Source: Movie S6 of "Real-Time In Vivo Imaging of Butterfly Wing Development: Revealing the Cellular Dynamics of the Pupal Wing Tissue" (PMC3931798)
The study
The authors lift the pupal forewing of the blue pansy butterfly, Junonia orithya, within 1 h after pupation, so that the dorsal hindwing is exposed, cover it with plastic wrap or cover glass, and film the living wing as it develops at about 27°C.

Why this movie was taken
It follows one compartment of the hindwing, CuA1, and its neighbours in a physically fixed pupa, to record the tissue and its colouring closely. CuA1 carries a large eyespot in the adult. It is a single bright-field view from a Keyence digital microscope with polarised illumination; no dye or fluorescent marker is used, so colours are those of the tissue, with possible reflections. The authors mention artifactual objects in the view, used as position references. Frames carry no structure labels and no clock. Images were probably taken every 2 min, but the exact time per movie frame is unsure; the paper uses images from 0 h to at least 139 h after pupation. Scale bar 100 µm.

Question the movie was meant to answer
How does the appearance of this wing region change during pupal life, and where and when does colour appear?

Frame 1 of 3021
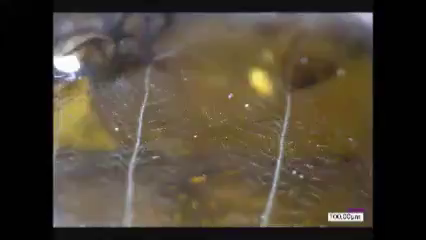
The pupal hindwing is a thin sac of two epithelial sheets, dorsal and ventral, with haemolymph between them and air-filled tracheae running along the vein spaces. Two tracheae stand out here because their gas reflects light, and they probably mark the veins bordering CuA1. Both narrow toward what is probably the distal wing margin. Fine, bright streaks beside them and across the compartment are probably tracheoles, which bring oxygen close to the epithelial cells.

In butterflies generally, signals from an organising centre near the middle of a compartment instruct surrounding cells early in pupal life. Some epithelial cells become scale and socket precursors; each scale cell later extends a flattened, cuticle-covered projection and makes pigment, usually only in the last days before emergence. The movie tests where and when that hidden plan becomes visible colour in CuA1, which carries a large eyespot in the adult.

The wing now appears to be in its early, unpigmented state: no eyespot rings and no scale rows can be seen between the tracheae. The epithelium is translucent, so the patchy warm tints probably come from underlying fat body and haemolymph rather than scale pigment. Absence of colour does not mean the cells are uncommitted.

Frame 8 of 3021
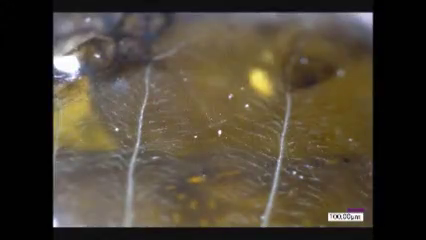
The wing did not visibly change its structure in this short interval, perhaps about a quarter of an hour if each frame is one 2-minute image. The two tracheae keep their course and width, and CuA1 still shows no scale rows or eyespot colour.

The branching air supply can now be read better: fine tracheoles leave both tracheae sideways in many roughly parallel strands and reach into the compartment from each side, so that cells far from a vein also lie close to an oxygen source. More strands show than before, but the opening frame was blurred by video compression, so this is not evidence of growth. Gas replacing fluid in tracheoles could also make them brighter, though these frames cannot show that.

An air network present this early was probably laid down before pupation. It need not be final: secondary tracheal branches also develop in the pupal wing of this species (PMC6237780).

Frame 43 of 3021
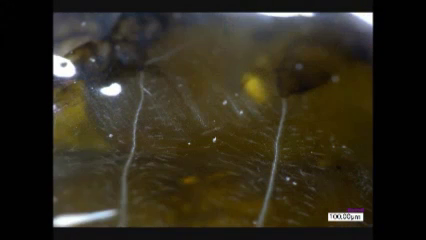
The wing is still an unpigmented epithelium, but its surface or its finest air tubes are becoming easier to detect. Faint oblique streaks become clearer in the part of CuA1 between the narrower ends of the two tracheae, and still finer parallel striations show in the neighbouring compartment. The streaks in CuA1 run at a different angle from the tracheoles leaving the tracheae sideways. They may be bundles of tracheoles whose fluid is being replaced by gas, or fine ridges in the thin cuticle over the epithelium; this view cannot separate the two.

A short side branch also appears on one trachea, but it does so together with a shift of the whole wing, then stays unchanged. It was therefore probably brought into view by the new angle or focus rather than grown.

The late darkening affects the whole field, so it reflects exposure, not pigment. The tracheae keep their course, and no scale rows or eyespot have appeared.

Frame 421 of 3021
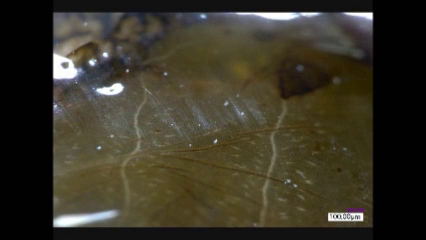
The wing is probably contracting or relaxing from the stretch it had at pupation, and its cover over CuA1 is clouding and creasing. Both tracheae, nearly straight before, gradually become wavy, as a tube would if the surrounding tissue shortened along it. One bends sharply where new creases cross it. These creases begin pale, then turn brown. Because they cross both veins without following scale rows, they are probably folds in the thin pupal cuticle that are tanning, not wing pattern; folded epithelium is also possible.

The yellow patches, probably fat body, fade or shrink from view as the tissue becomes evenly hazy. Fat body may be moving away, or denser epithelium may hide it. Tracheoles now show mainly as short, scattered dashes, which need not mean they are lost.

The oblique streaks sharpen but stay straight and in place while the tracheae bend, which favours surface ridges over tracheoles. The "side branch" lengthens parallel to them, so it may be a ridge too. No eyespot colour has appeared.

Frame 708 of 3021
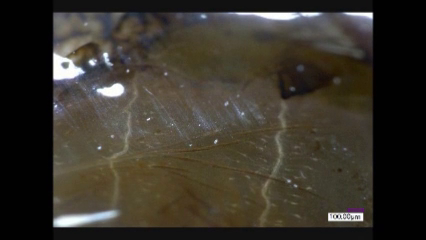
The wing tissue is sliding and buckling beneath a stationary cuticle. Both tracheae turn from gently wavy to sharply kinked, and the kinks change position rather than simply deepening, as if the tissue were shortening along the veins while also moving. One trachea drifts away from CuA1 and the other shifts back and forth. Meanwhile the creases and oblique streaks stay put, which strongly favours cuticle over epithelium and suggests that the cells have separated from it (apolysis). The drifting trachea keeps a bend where it crosses the crease, so the fold may press on the tissue below or refract light.

The supposed side branch was wrong: the trachea moves clear of it, leaving an unattached streak on the surface.

Near the narrower tracheal ends, the tissue turns duller and more opaque, and the last yellow patch and the faint tracheal continuation there fade from view. A thickening epithelium could hide them, though focus may contribute. No scale rows or eyespot colour are visible.

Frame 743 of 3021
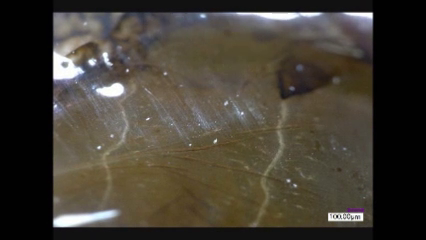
The wing tissue keeps sliding under its fixed cuticle, and now mainly in one direction. The bends in both tracheae travel toward the narrower, probably distal, ends by roughly 20-30 µm, and the trachea that was drifting away from CuA1 moves farther out. Most of its shift comes late in the interval, after smaller to-and-fro movements. The creases and oblique streaks stay put, which again supports separation of the cells from the cuticle.

The other trachea becomes less kinked where it passes under the first crease. Its bends keep their order as they move, so they belong to the tissue; a crease pressing on it or refracting light would hold a bend in place. The sheet is therefore probably being displaced and locally relaxed rather than shortening steadily. Slow epithelial contraction or haemolymph pressure could drive this; the frames cannot tell which.

Tracheole dashes remain beside this trachea but are faint elsewhere in CuA1. No scale rows or eyespot colour have appeared.

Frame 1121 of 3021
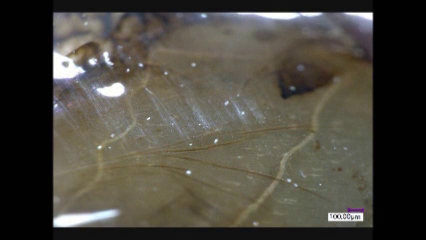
The wing tissue makes a large slide beneath its fixed cuticle, then almost stops. The farther trachea crosses the first crease about 200 µm farther out, and most of this shift comes in one early burst of perhaps two hours, while creases and surface streaks stay put. The proximal parts of both tracheae move the opposite way only after that burst, by roughly 70-90 µm, and the tissue then settles. The two tracheae end tilted the same way, and the distance across CuA1 between them changes little. The sheet is therefore probably sheared in stages, rather than widened or turned as one rigid plate. Haemolymph pressure or epithelial contraction could drive this.

After the slide, the farther trachea bends more sharply at the crease, suggesting that the fold locally presses or catches the tissue. This revives a possibility I had set aside.

The nearer trachea's distal continuation is visible again, so its earlier fading need not mean permanent thickening. A pale line beside it may be the wing margin or a tissue fold.

The tissue becomes greyer and hazier, perhaps as scale cells grow, though no scale rows can be resolved. Brown spots beyond the trachea darken without moving with it, so they are probably in the cuticle, not eyespot pigment.

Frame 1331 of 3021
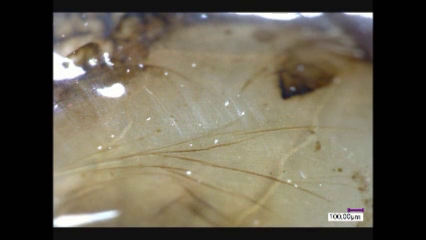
The wing tissue has nearly stopped sliding and is instead becoming opaque, probably because scale cells are extending and their growing surfaces and new cuticle scatter light. Over perhaps seven hours, the tracheole dashes fade first. The trachea nearer the creases then dims until little more than a short stretch beside them is distinct, while the farther one stays in place but pales, especially toward its narrower end.

The creases above remain sharp, so the veil seems to lie below the cuticle and over or around the air tubes. Tissue sinking out of focus or fluid gathering under the cuticle could also contribute; fading need not mean the tubes have lost their gas. The overall brightening may be partly exposure.

The creases and brown spots stand out more, and faint brown marks appear near both tracheae. The marks are isolated and form no rings, so they look more like tanning or damage in the cuticle than eyespot pigment. No definite scale rows are resolved, and CuA1's even, creamy tint is not yet patterned colour.

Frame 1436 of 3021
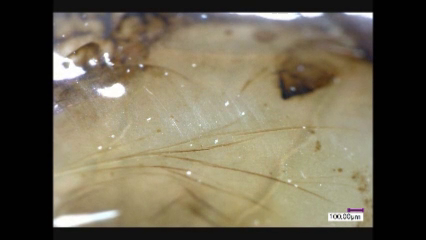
The wing tissue continues to turn opaque without sliding, which fits scale cells still growing and laying down cuticle that scatters light over the air tubes. Over perhaps three and a half hours, the farther trachea loses contrast gradually along its visible length, until its narrower end is barely traceable and the rest is a pale band with a soft edge. The last short stretch of the nearer trachea also weakens. Both keep their position and bends, so they are being veiled rather than moved sideways.

The creases and surface streaks above remain sharp, so a general loss of focus is unlikely, but the tissue could still be sinking away from the cuticle, or fluid could be collecting between them. The frames cannot separate these from scale growth.

CuA1 looks slightly yellower, but so does most of the field, so this is weak evidence for pigment. No rings or scale rows can be made out: any eyespot plan in the cells is still hidden.

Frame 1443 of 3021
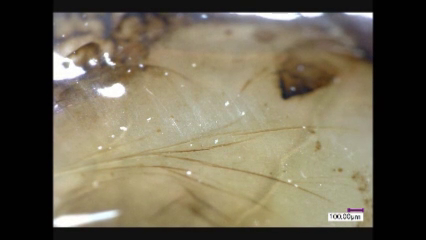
The wing tissue did not visibly change over this interval, perhaps about a quarter of an hour. The farther trachea keeps its course, bends and pale, veiled look, and the last short stretch of the nearer one stays in place and faint. That steadiness fits a slow process such as scale growth, which should hardly register over so few frames, but it does not separate growth from tissue sinking or fluid gathering under the cuticle.

A small, sharp bright body appears abruptly beside that last stretch of the nearer trachea and then remains. It is probably a droplet or particle on the cuticle or cover: it arises far too quickly for a cell to differentiate, and it resembles the isolated specks already scattered over the surface. It should not be taken for the white centre of an eyespot or for regained gas in the trachea. CuA1 still shows no scale rows or patterned pigment.

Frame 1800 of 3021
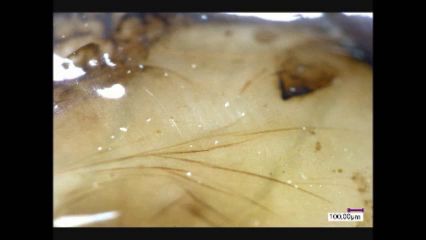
The wing tissue has now veiled its air tubes almost completely while still hardly moving, probably because growing scale cells and their cuticle scatter more light. Over perhaps 12 hours, the farther trachea's pale band fades mainly in the first third and is essentially untraceable by about halfway; the last stretch of the nearer trachea disappears too. The creases above stay sharp, so focus on the cuticle is kept, though deeper tissue could still be sinking.

A broad grey-green band persists along the farther trachea's course, and a fainter one lies near the nearer trachea's former stretch. These are probably the haemolymph-filled vein spaces, wider than the tubes inside them, seen against paler, more opaque tissue in CuA1.

The tissue turns yellower, most clearly late. Early scale pigment or changing haemolymph could contribute, but the warming extends across most of the field, so illumination or colour balance may explain it. No eyespot rings or scale rows are resolved.

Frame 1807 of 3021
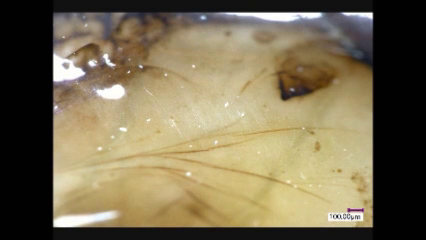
The wing tissue did not visibly change over this interval, perhaps about a quarter of an hour. The two grey-green bands thought to be haemolymph-filled vein spaces keep their place and width beneath the fixed creases, so the epithelium is neither sliding nor noticeably swelling. The tracheae inside them remain hidden, as expected if scale cells and their new cuticle are veiling them slowly, though this short stretch cannot exclude tissue sinking or fluid gathering.

CuA1 has no eyespot rings or resolvable scale rows. The yellow tint does not build further within the compartment, so the late warming noted before gains no support as scale pigment. In butterflies generally, scale cells spend days building their cuticle before most pigment appears, so a pale, patternless surface is still compatible with cells already committed to different colours.

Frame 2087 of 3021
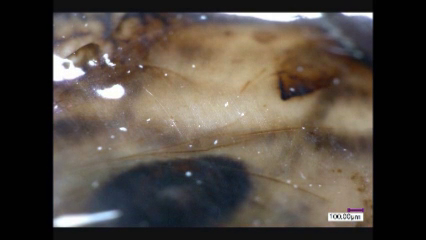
CuA1's scale cells switch on pigment, so the hidden eyespot plan becomes visible between the two vein spaces. For more than half of the interval (about nine hours if frames are 2 minutes apart), the field only warms. An orange ring then forms around a pale centre, dark pigment appears outside it, and finally black spreads through most of the spot, leaving reddish traces and a small, dim pale focus.

In other *Junonia*, ommochromes give orange-red and appear before melanin, so this order probably reflects scale cells starting different pigment pathways at different times. The black did not simply spread from the centre: neighbouring cells were probably reading an earlier positional pattern. The loss of orange may mean that melanin builds up in the same scales or in cover scales above them.

Late in the interval, dark patches also appear outside the eyespot, including along the farther vein space, so melanin production probably begins there too. The creases stay fixed; those over the eyespot lose contrast against the black scales below.

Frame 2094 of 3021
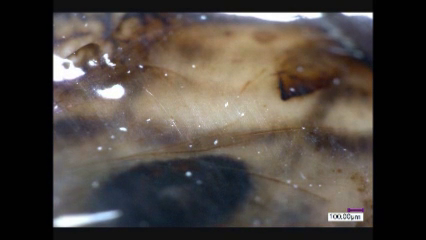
The scale cells outside the eyespot probably keep adding melanin, while the eyespot itself holds its boundary. Over perhaps a quarter of an hour, the dark band crossing the farther vein space and the grey areas beside the eyespot deepen by roughly a tenth to a fifth. They do so mostly in place, as expected if cells already assigned to dark scales are filling with pigment, rather than pigment flowing between cells. The pale areas distal to the band stay pale, so a general drop in exposure is unlikely to explain this.

The band lies distal to the eyespot, so it is probably the parafocal element, the outermost part of the same pattern system as the eyespot (PMC11394314).

The black area neither widens nor shifts, and its dim focus and reddish traces remain. Its edge therefore probably marks a limit between cells with different colour fates, not a front still advancing. Outer rings could still develop beyond it. The crease that crosses the farther vein stays fixed but loses some contrast as the tissue beneath darkens.

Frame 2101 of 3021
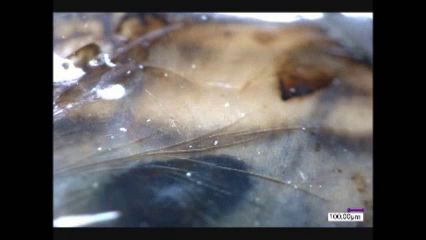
The wing's cover suddenly wrinkles and becomes more reflective, probably because fluid between the loosened pupal cuticle and the scales is being withdrawn or replaced by air. Within perhaps ten minutes, extra fine folds fan out from the old creases and cross the eyespot, their edges catching light, and a blue-grey sheen spreads over much of CuA1 and the tissue beyond the creases. Before emergence, insects generally resorb moulting fluid and let air in beneath the old cuticle; drying of the cuticle or a change in the cover's contact could look similar.

The eyespot keeps its position and outline, so the sheen is a veil over the pigment rather than loss of melanin. Its pale focus looks bluer and brighter, as scales would if air around them made them scatter more, but the sheen extends well outside the spot, so this is not yet evidence of structural colour. The surface specks stay put, which argues against a shift of the cuticle or cover as a whole.

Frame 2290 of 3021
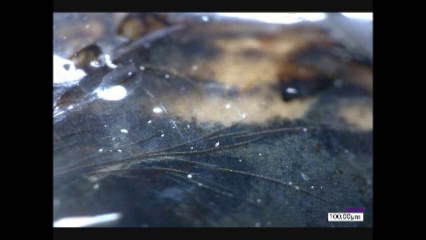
Scale cells around the eyespot now blacken, so the wing's background pattern appears in a rapid burst, followed by slow filling. In roughly the first hour (at 2 minutes per frame), the pale tissue beside the eyespot turns dark blue-grey almost everywhere at once. This fits cells already committed to melanin switching on together, not pigment spreading out from the eyespot. The spot's outline becomes faint as its surroundings catch up, so its earlier sharp edge marked partly a difference in timing; its dim focus persists.

Beyond the creases the dark region stops at a scalloped edge that hardly advances afterwards, probably because single scales or small groups are either dark or pale. The pale band beyond stays largely unmelanised, though its proximal or distal end and a stripe across it darken slowly. Its late brightening may be exposure.

The blue-grey sheen I ascribed to fluid loss may partly have been early melanin. A blue structural colour is possible, but polarised light could also produce this tint.

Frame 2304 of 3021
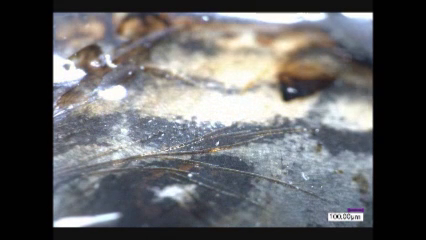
Air probably replaces fluid around and inside the scales, so the wing's finished pattern emerges abruptly from beneath the dark veil. In perhaps fifteen minutes, tissue around the eyespot turns from blue-grey to pale, finely striated grey, and the buff bands become cream-white. The eyespot stays dark, its focus becomes a crisp white patch and reddish traces reappear. Brightening continues more slowly afterwards. Exposure may add to it, but cannot alone explain why neighbouring areas brighten so unequally.

Melanin would not vanish this fast. Chitin scatters more light against air than fluid, so weakly pigmented scales whiten while melanised ones still absorb. Many bright surface specks also disappear and tiny beads line a crease, consistent with fluid retreating, though fluid itself is not seen.

My earlier reading of near-uniform melanin production around the eyespot was therefore too strong, though not necessarily false. The same tissue was pale while still wet, before it darkened, so some melanin probably did form; wet scales then made it look denser than it is. The scalloped dark band beyond the creases mostly persists, so it is probably well melanised, but it whitens in a stretch near the crease ends.

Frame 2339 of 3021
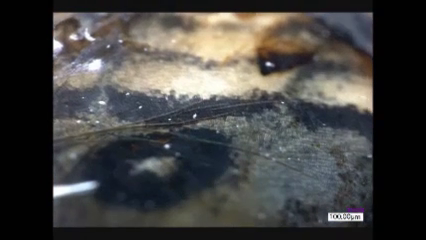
Most of the whitening abruptly reverses, probably because fluid spreads back among the scales when the whole preparation shifts. For roughly the first 45 minutes (at 2 minutes per frame) nothing changes visibly. Then eyespot, dark bands, creases and surface specks all shift together by about 230 µm. The wing is therefore not sliding beneath its cuticle as before; the pupa moved as a body or was repositioned.

With the shift, the focus and the grey tissue beside the eyespot lose nearly half their brightness and the black loses more, while cream tissue farther out loses only about a fifth. The glinting beads vanish, and creases over the eyespot almost disappear. Exposure alone should dim these areas alike, so re-wetting is likely, although a new lighting angle could contribute. The buff focus and deeper black do not show new pigment.

The shift brings the eyespot's far edge into view: a closed black oval around its focus, set off by buff-olive tissue. Fine parallel lines in the grey area are probably scale rows. Dark, speckled patches beyond it probably reflect scattered melanised scales, which suggests that some brown marks I placed in the cuticle may be wing pattern.

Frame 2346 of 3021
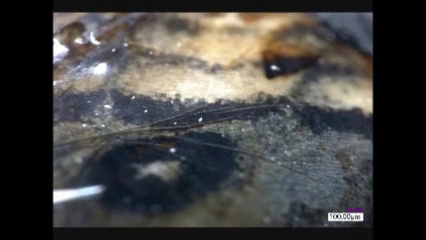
The scale layer did not visibly change over this interval, perhaps about a quarter of an hour. The black eyespot keeps its outline, pale focus and small reddish traces, and the scalloped edge of the dark band distal to it neither advances nor fills in, so these frames show no new melanin production and no renewed whitening from air entry.

The whole preparation moves part of the way back from its earlier shift, by about 40 µm. Eyespot, creases, surface specks and the bright rod beside the spot all move together, with no measurable slip between scales and cuticle. That differs from the early pupa, when tissue slid beneath fixed creases, and it gives no evidence of wing expansion or of the adult pulling free. A movement of the pharate adult's body that rocks the whole pupa, recoil of the preparation, or a stage shift would look the same here. The rod moving equally leans toward a shift of the whole preparation, though it could simply be attached to the pupa.

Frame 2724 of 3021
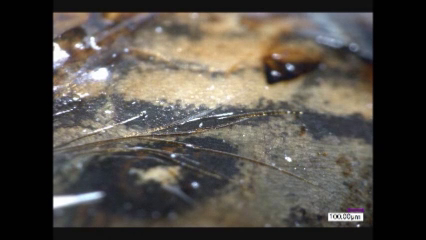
Air probably spreads back into fluid between scales and pupal cuticle, so the wing whitens again in patches. For about five hours (at 2 minutes per frame) the tissue beside the eyespot darkens by roughly a third, and a dark veil spreads around the crease ends, as if the space were still becoming wetter. Then a pale, sharp-edged patch appears there beside the dark band. Within about two more hours the eyespot's black abruptly doubles in brightness and turns matte, the tissue beside it becomes pale grey-buff with fine scale rows, and the far stretch of the band follows. After that little changes. Such a stepwise advance fits a retreating fluid film better than pigment synthesis, though cuticle drying or lifting could look similar. Creases that start to glint and stand out also suggest a drier or detached cuticle.

The eyespot keeps its outline, so its matte look comes from dry scales scattering light over melanin, not from pigment loss. The band stretch near the crease ends pales as it did at the first whitening, so wetness had darkened it. The wing neither expands nor pulls free.

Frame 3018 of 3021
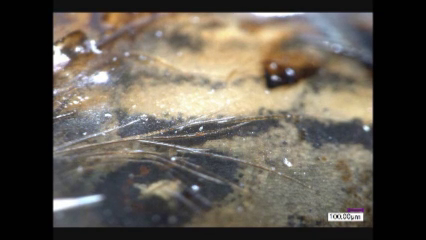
The scale-bearing wing slides again beneath its old pupal cuticle, showing that the two are still separate late in development. For perhaps six to seven hours (at 2 minutes per frame) the pattern drifts only slightly. Then the eyespot and, to a smaller or similar degree, the nearby scalloped band edge move proximally relative to the creases and surface specks. The focus moves by about 60 µm over some three hours, but the far stretch of the dark band by only about 10-20 µm, so the wing shears or tilts rather than sliding evenly. Movements of the pharate adult or changing haemolymph pressure could drive this; cell rearrangement is unlikely in finished scales.

Before the slide, brown creases over the eyespot turn bright, and part of the dark band becomes matte grey. Both fit more air under a drying or lifting cuticle, though changed reflection angles could contribute. The reddish traces clear the creases and move with the eyespot, so they belong to its scales, probably as remnant ommochrome. No new colour field, wing expansion or emergence is visible.

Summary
The hindwing's two epithelial sheets are supplied with air by tracheae and carry scale cells whose colour plan stays hidden until late. By frame 421 the tracheae become wavy while creases form and tan. By frames 708-1121 the tissue slides beneath fixed creases, so it has probably separated from the pupal cuticle. By about frame 1800 it is opaque and veils the tracheae, probably as scale cells grow. From about frame 1970 an orange ring, then black, reveals the eyespot, and darkening outside it follows. At frames 2293-2305 much of the wing whitens abruptly, probably as air replaces fluid around the scales. This largely reverses by frame 2341, when the whole preparation shifts, and returns in steps at frames 2503-2569. The scaled wing slides again, unevenly, before the end, without emerging.

The dark band distal to the eyespot crosses both former tracheal courses. It is probably the parafocal element (PMC11394314).

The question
The movie answers this partly. Frame 1800 shows opaque, patternless tissue; by frame 2087 the eyespot lies between the former tracheal courses, its orange ring having preceded black. Black begins outside the ring and closes over it. Dark areas outside the eyespot begin by frame 2087 and expand by frame 2290, so colour starts in the eyespot and the surroundings follow. Frame 3018 shows the final state: black eyespot with buff focus and reddish traces, dark distal band, and cream and grey-buff fields.

Order and place are clear, but clock times are not. At 2 minutes per frame the first orange would come at about 66 h, whereas whole-wing series of this species show the red ring at around 147 h (PMC6237780); real intervals may be about twice those given, or filming began late. Wetness, exposure and polarised light confuse pigment with optical change, especially between frames 2290 and 2569. The movie identifies no pigment chemically and cannot settle whether any blue is structural.

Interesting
1. The wing tissue slides and tilts under its cuticle (frames 708-1121). Distal parts swing outward in one burst; proximal parts move the other way afterwards. Slow contractions of the whole wing are known at this stage (PMC6237780), and haemolymph pressure or the fixation itself could contribute. The sliding is clear, the cause unknown. Membrane-labelled cells, pressure measurements and unfixed controls would help.

2. Orange precedes black and mostly disappears beneath it (frames 1807-2087), leaving reddish traces. This overpainting is known in several butterflies (PMC6237780). The same scales may add melanin after ommochrome, or black cover scales may hide orange ground scales. I am fairly sure of the order, unsure of the mechanism. Staged single-scale imaging, pigment extraction, and knockout of *Ddc* or *vermilion* could separate these.

3. The pattern whitens within about half an hour, loses most of that whitening when the preparation shifts, and whitens again in patches. Reversal with little change in outline favours air and fluid exchange over pigment change, so darkness in wet scales overstates melanin. Re-wetting dissected wings with index-matching fluid should restore the dark look; optical coherence tomography could follow the fluid in living pupae.

